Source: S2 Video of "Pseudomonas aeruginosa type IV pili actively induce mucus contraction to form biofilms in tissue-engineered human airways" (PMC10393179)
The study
The authors grow AirGels, tube-shaped human airway tissues made from primary bronchial epithelial cells on a collagen/Matrigel scaffold, with mucus-secreting and ciliated cells and air in the lumen. They infect them with the bacterium Pseudomonas aeruginosa and image the live tissue to study how bacteria colonise the mucosal surface.

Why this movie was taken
It is a short dynamic view of an infected AirGel, 13 h after inoculation. This infection used cells from a cystic fibrosis donor; the matching still figure gives the AirGel's age as 62 days. The bacteria (PAO1, apparently wild type) constitutively express the red fluorescent protein mScarlet; the single orange channel is taken to be this signal, though the caption does not state the colour. Mucus (jacalin) and cell membranes (CellMask) were also stained in this experiment, but no separate colours for them are seen in the frames supplied. Spinning disk confocal, single panel, 50 frames; the printed clock runs from 0 to 4 sec. Scale bar 50 µm.

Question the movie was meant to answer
How are the bacteria distributed in the airway lumen at this time, and what movement, if any, do they show over a few seconds above a ciliated epithelium?

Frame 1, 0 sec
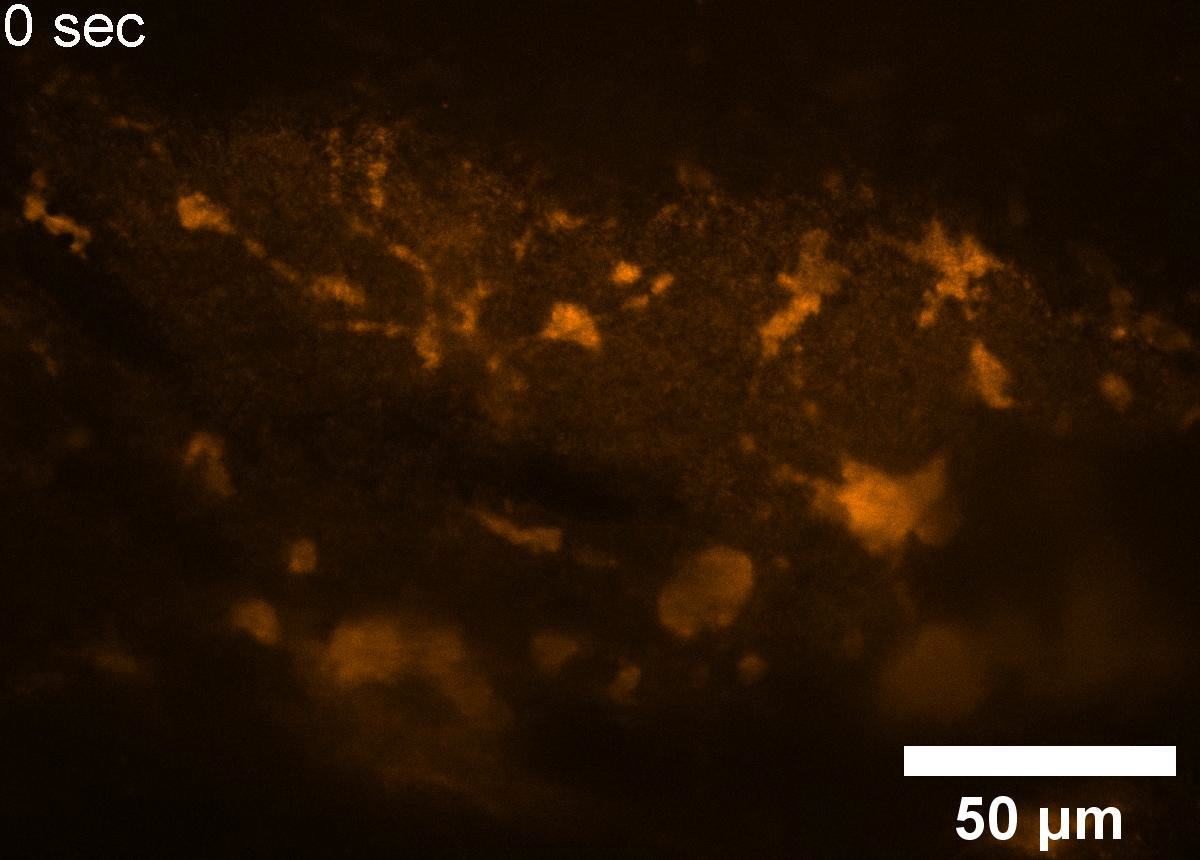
The airway lining normally clears itself: goblet cells secrete gel-forming mucins that trap inhaled bacteria, and ciliated cells, typically beating around 10 times per second, sweep that gel along. In cystic fibrosis, defective CFTR reduces chloride and bicarbonate secretion, leaving mucus concentrated, sticky and hard to move. Here *P. aeruginosa* has had 13 h in such a lumen. Because bacterial division takes tens of minutes, a recording of about five seconds can only reveal swimming, fluid flow, ciliary transport, or mucus being shaken or stretched in place.

At this moment the bacteria are gathered into discrete communities rather than spread as an even film. The mScarlet signal is concentrated in irregular clusters from a few to roughly 25 µm across, each far larger than a rod 1–2 µm long and so probably holding many cells. Several clusters taper into or are joined by thin strands, which suggests bacteria held in stretched mucus, although the mucus itself is not visible here. Fine granular signal between clusters could be scattered single bacteria, or background. The smooth, rounded bodies away from the strand network are ambiguous: out-of-focus aggregates or shed epithelial cells carrying signal are both possible. A single frame cannot show whether the clusters are anchored, drifting or being moved by cilia.

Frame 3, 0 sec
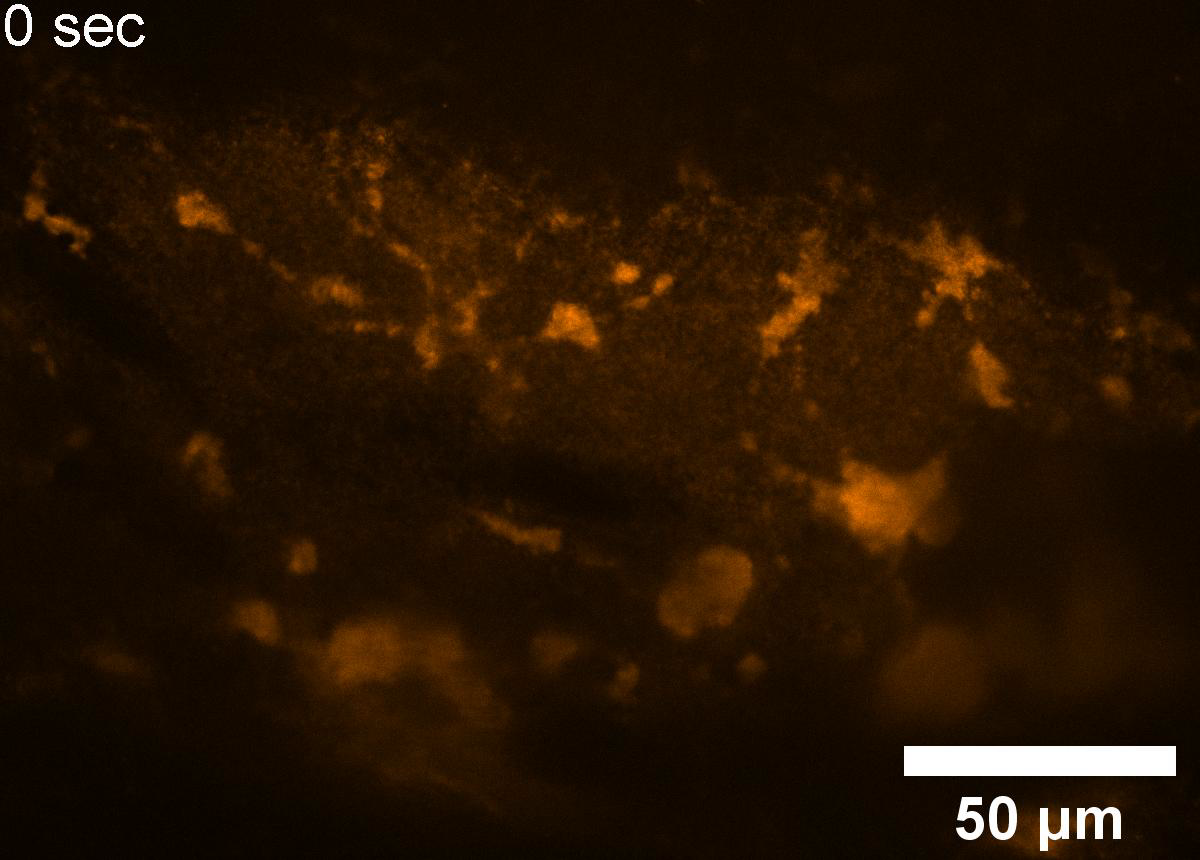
The bacteria fall into two populations here: communities held in place, and a mobile suspension between them. The two views are about 0.2 s apart, time for roughly two ciliary strokes at a typical beat rate. Most clusters, including the angular mass and the rounded body beside it, stay where they are to within about 0.1 µm. The rounded cluster at the far end of the strand-linked chain shifts by about 0.35 µm, so it is held less rigidly. Neighbouring clusters that keep their spacing are probably embedded in one cohesive mucus gel or attached to the surface.

The fine grain between clusters, by contrast, is almost completely replaced in this time. Camera noise does not explain it: the rounded body is brighter than this haze, yet fluctuates far less, and the haze pattern partly persists from one frame to the next before it is lost. Loose bacteria are therefore probably moving here. *P. aeruginosa* swims at about 10 to 60 µm per second in liquid (PMC6759568), fast enough to do this, but fluid stirred by cilia would also mix loose cells, and no single grain can be followed.

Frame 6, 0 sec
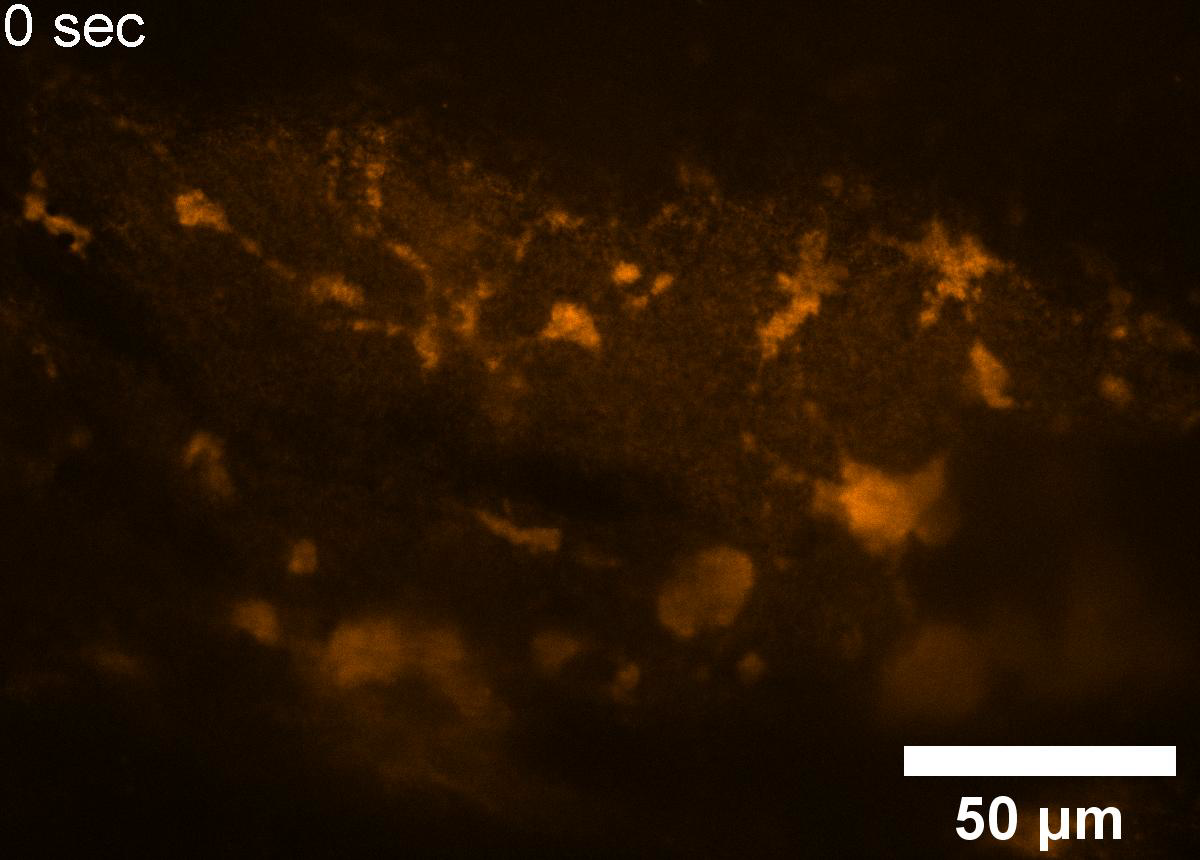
The communities stay put for another 0.3 s, about three strokes at a typical ciliary beat rate, with no net transport. The angular mass and the rounded body beside it are rigid to within about 0.05 µm, while the rounded cluster at the end of the chain is displaced by up to 0.4 µm and comes most of the way back. A community that is nudged and returns behaves like one on an elastic tether, as a cohesive gel or a flexible attachment would provide. Cilia are a natural source of such nudges, but they are not labelled.

Around the clusters the loose bacteria keep exchanging: none of the haze pattern from the start of the interval survives to its end. The faint thread at the elongated cluster's lower tip stays in place through this turnover, so it is a held strand rather than part of the suspension. No grain takes a traceable path, so swimming cannot yet be separated from ciliary stirring.

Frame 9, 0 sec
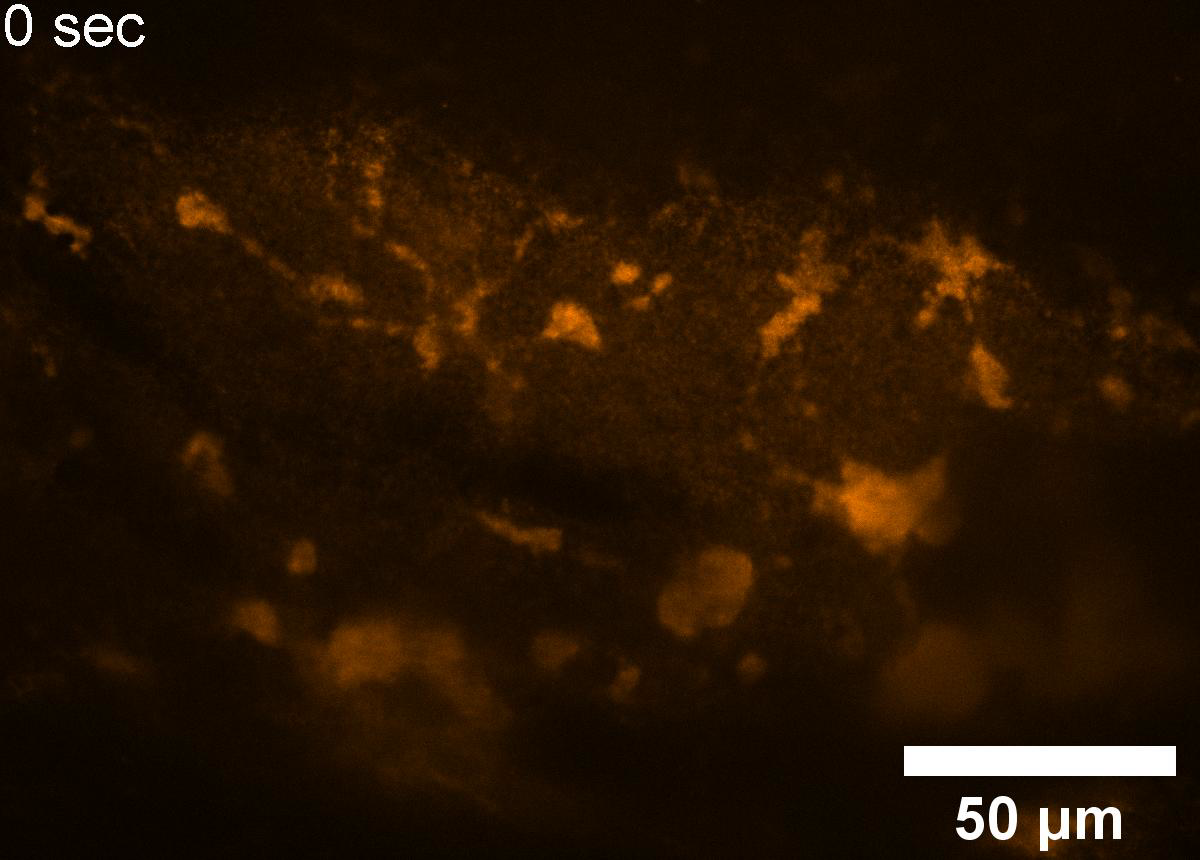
The colonised layer makes no net progress for another 0.3 s, so what holds the communities resists whatever ciliary push reaches them. The elongated cluster and the angular mass keep their spacing. Two small, faint mScarlet bodies between them, only about 3 µm across, also hold position. A freely swimming cell would probably have moved several micrometres, so these are more likely small trapped groups of bacteria, or part of the same strand network. A stiff mucus gel would explain why large and small groups stay put together, but attachment to the epithelium fits too.

The thread at the elongated cluster's lower tip also persists, with no strand being drawn out or lost. The haze around it is renewed completely again, as expected of a loose bacterial suspension in motion, whether by swimming, by fluid stirred by cilia, or both.

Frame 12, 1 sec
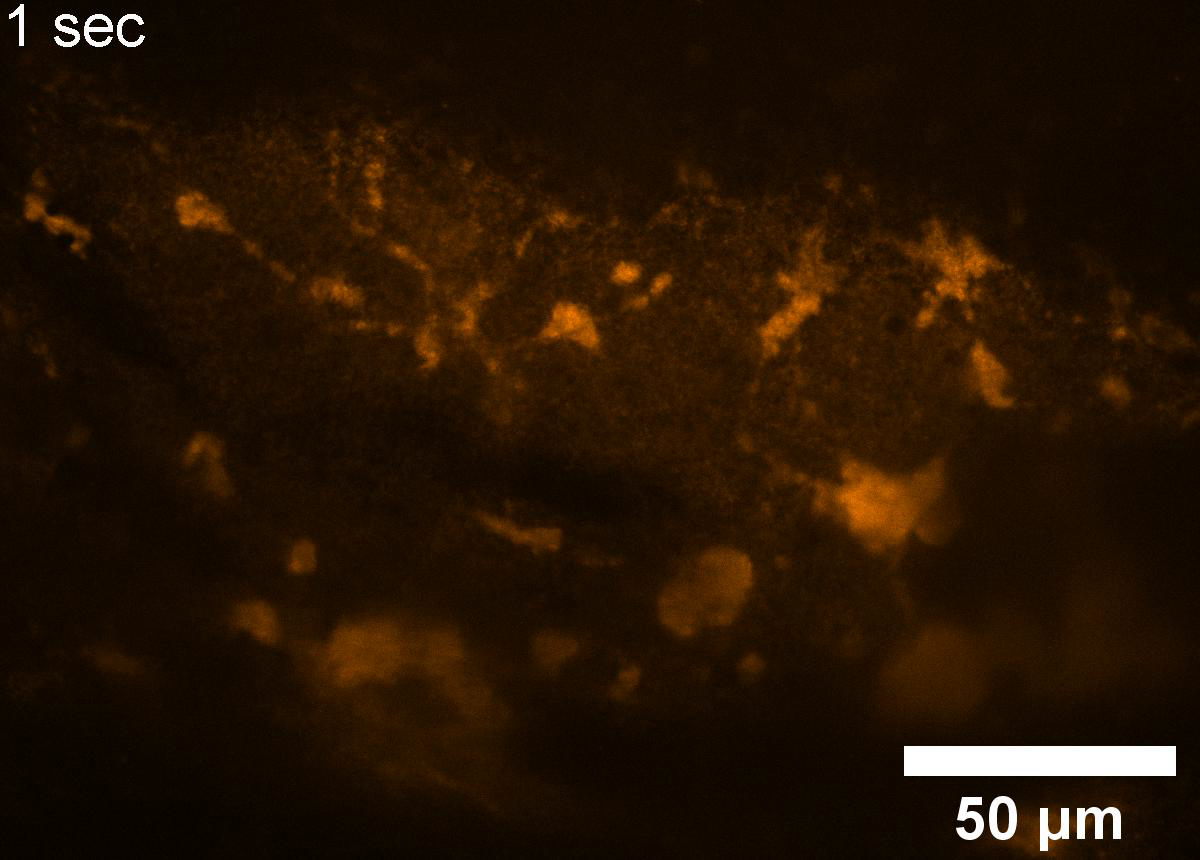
The colonies have now stayed in place for about 1.1 s, which rules out fast clearance. Normal pig trachea has been measured carrying mucus at about 90 µm per second, and cultured human airway cells at roughly 2–24 µm per second (PMC3553101); either would show here. Instead the clusters move less than a micrometre, so they are either in mucus that is barely being transported or fixed to the epithelium.

They are not all motionless, though. The rounded cluster of the chain has been pushed out and back repeatedly, with excursions every 0.3–0.4 s, and in this interval it swings by about 0.5 µm; the beaded thread beside it moves too. The angular mass stays rigid at the same moments, so this is not vibration of the whole sample. Cilia tugging on a tethered mucus strand would probably look like this. At about 10 frames per second a faster beat would appear slowed, so its true rate is unknown.

Two dark round spots about 4 µm across appear beside the branched cluster. They look like non-fluorescent bodies displacing a fluorescent suspension, which supports the haze being real bacterial signal.

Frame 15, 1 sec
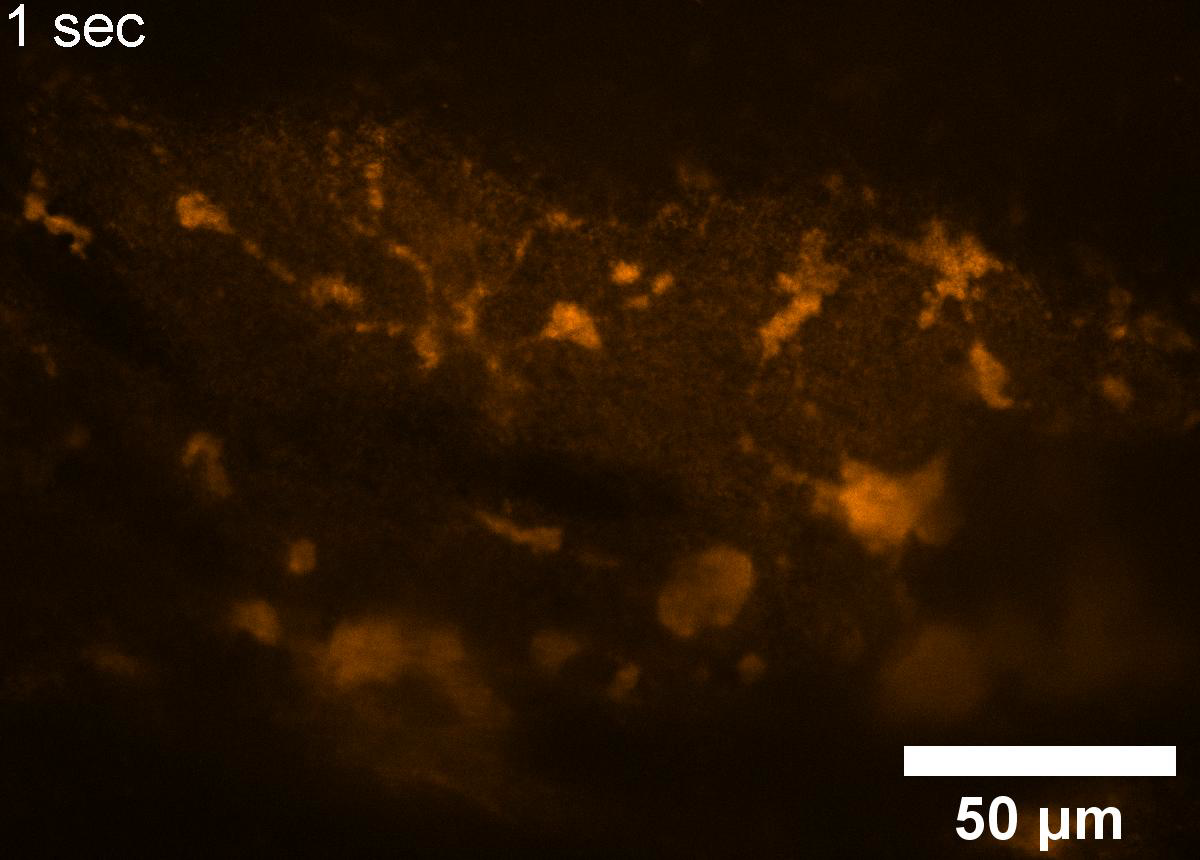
The bacterial communities remain tethered for another 0.3 s, and nothing in the network is carried along the airway. The triangular cluster and the three small bodies beside it keep their spacing and outlines. The rounded cluster makes one more small excursion and returns, by about 0.3 µm, so the elastic hold on the chain continues.

The thread below the elongated cluster stays on its curved path toward the small body beside the angular mass. It stands clear of the haze throughout, so a real, thin strand carrying few bacteria probably reaches toward these communities.

The haze of loose bacteria is again fully renewed, and part of it may be seen moving around an obstacle: one of the two dark spots becomes hard to see while the other persists, as objects drifting through the suspension or out of focus would do.

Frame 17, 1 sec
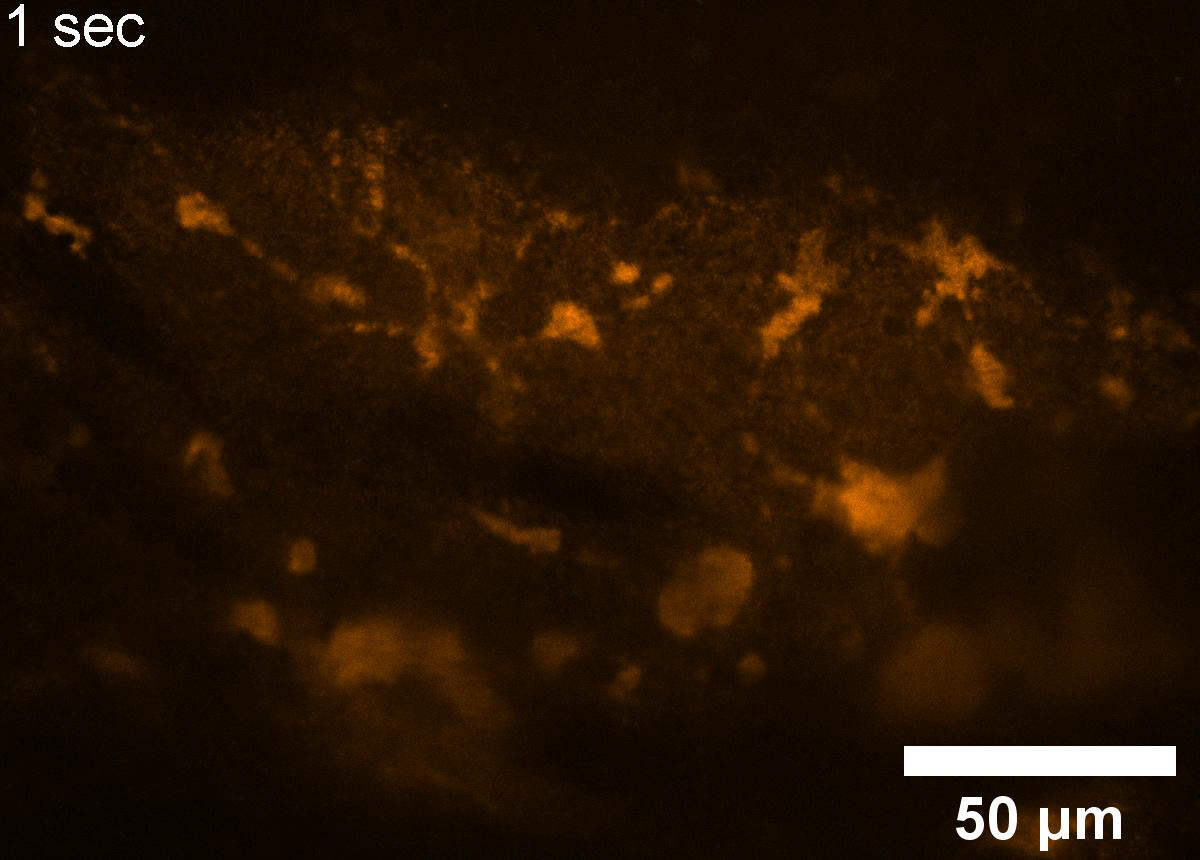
The bacterial communities remain trapped, with no clearance over another 0.2 s. The triangular cluster and the three small groups above it keep their spacing, so whatever holds them, cohesive mucus or attachment to the epithelium, does not yield to any ciliary push.

The strands hold too. The short oblique strand above the converging branches keeps both its upper part and its fainter lower tail, so no fibre is breaking or slackening here. The chain does flex: its rounded cluster is displaced by about 0.3 µm within these three frames. Thin, bacteria-lined mucus that is pulled sideways yet keeps its connections would probably behave this way. The loose bacteria around the strands continue to exchange within 0.2 s.

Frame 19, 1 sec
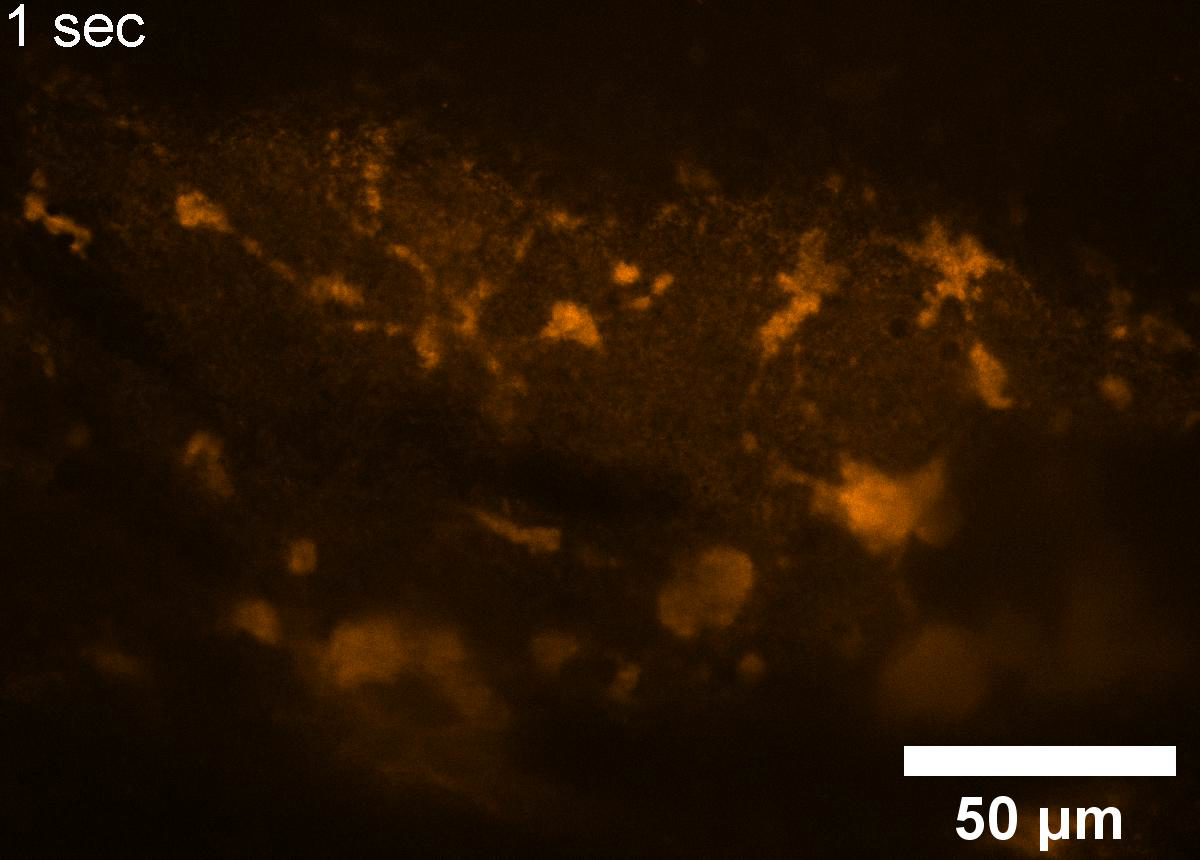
The bacterial communities stay trapped for another 0.2 s, with the elongated cluster, the branched cluster and the angular mass keeping their spacing, so clearance is still not under way. The thread below the elongated cluster remains on its curved path toward the small body near the angular mass, as it has since the start, which makes it a lasting strand rather than chance flicker.

The two dark round spots beside the branched cluster, about 4 µm across, are both clear now, and one has drifted about 2 µm over the past 0.8 s while the clusters beside it have not moved. They therefore cannot be fixed specks in the optics or openings in the tissue. They are probably unlabelled bodies, such as mucus globules or cell debris, suspended in the same fluid as the loose bacteria. Their slow drift fits local flow or jostling in a fluid layer around the tethered network; the haze itself is still renewed within 0.2 s.

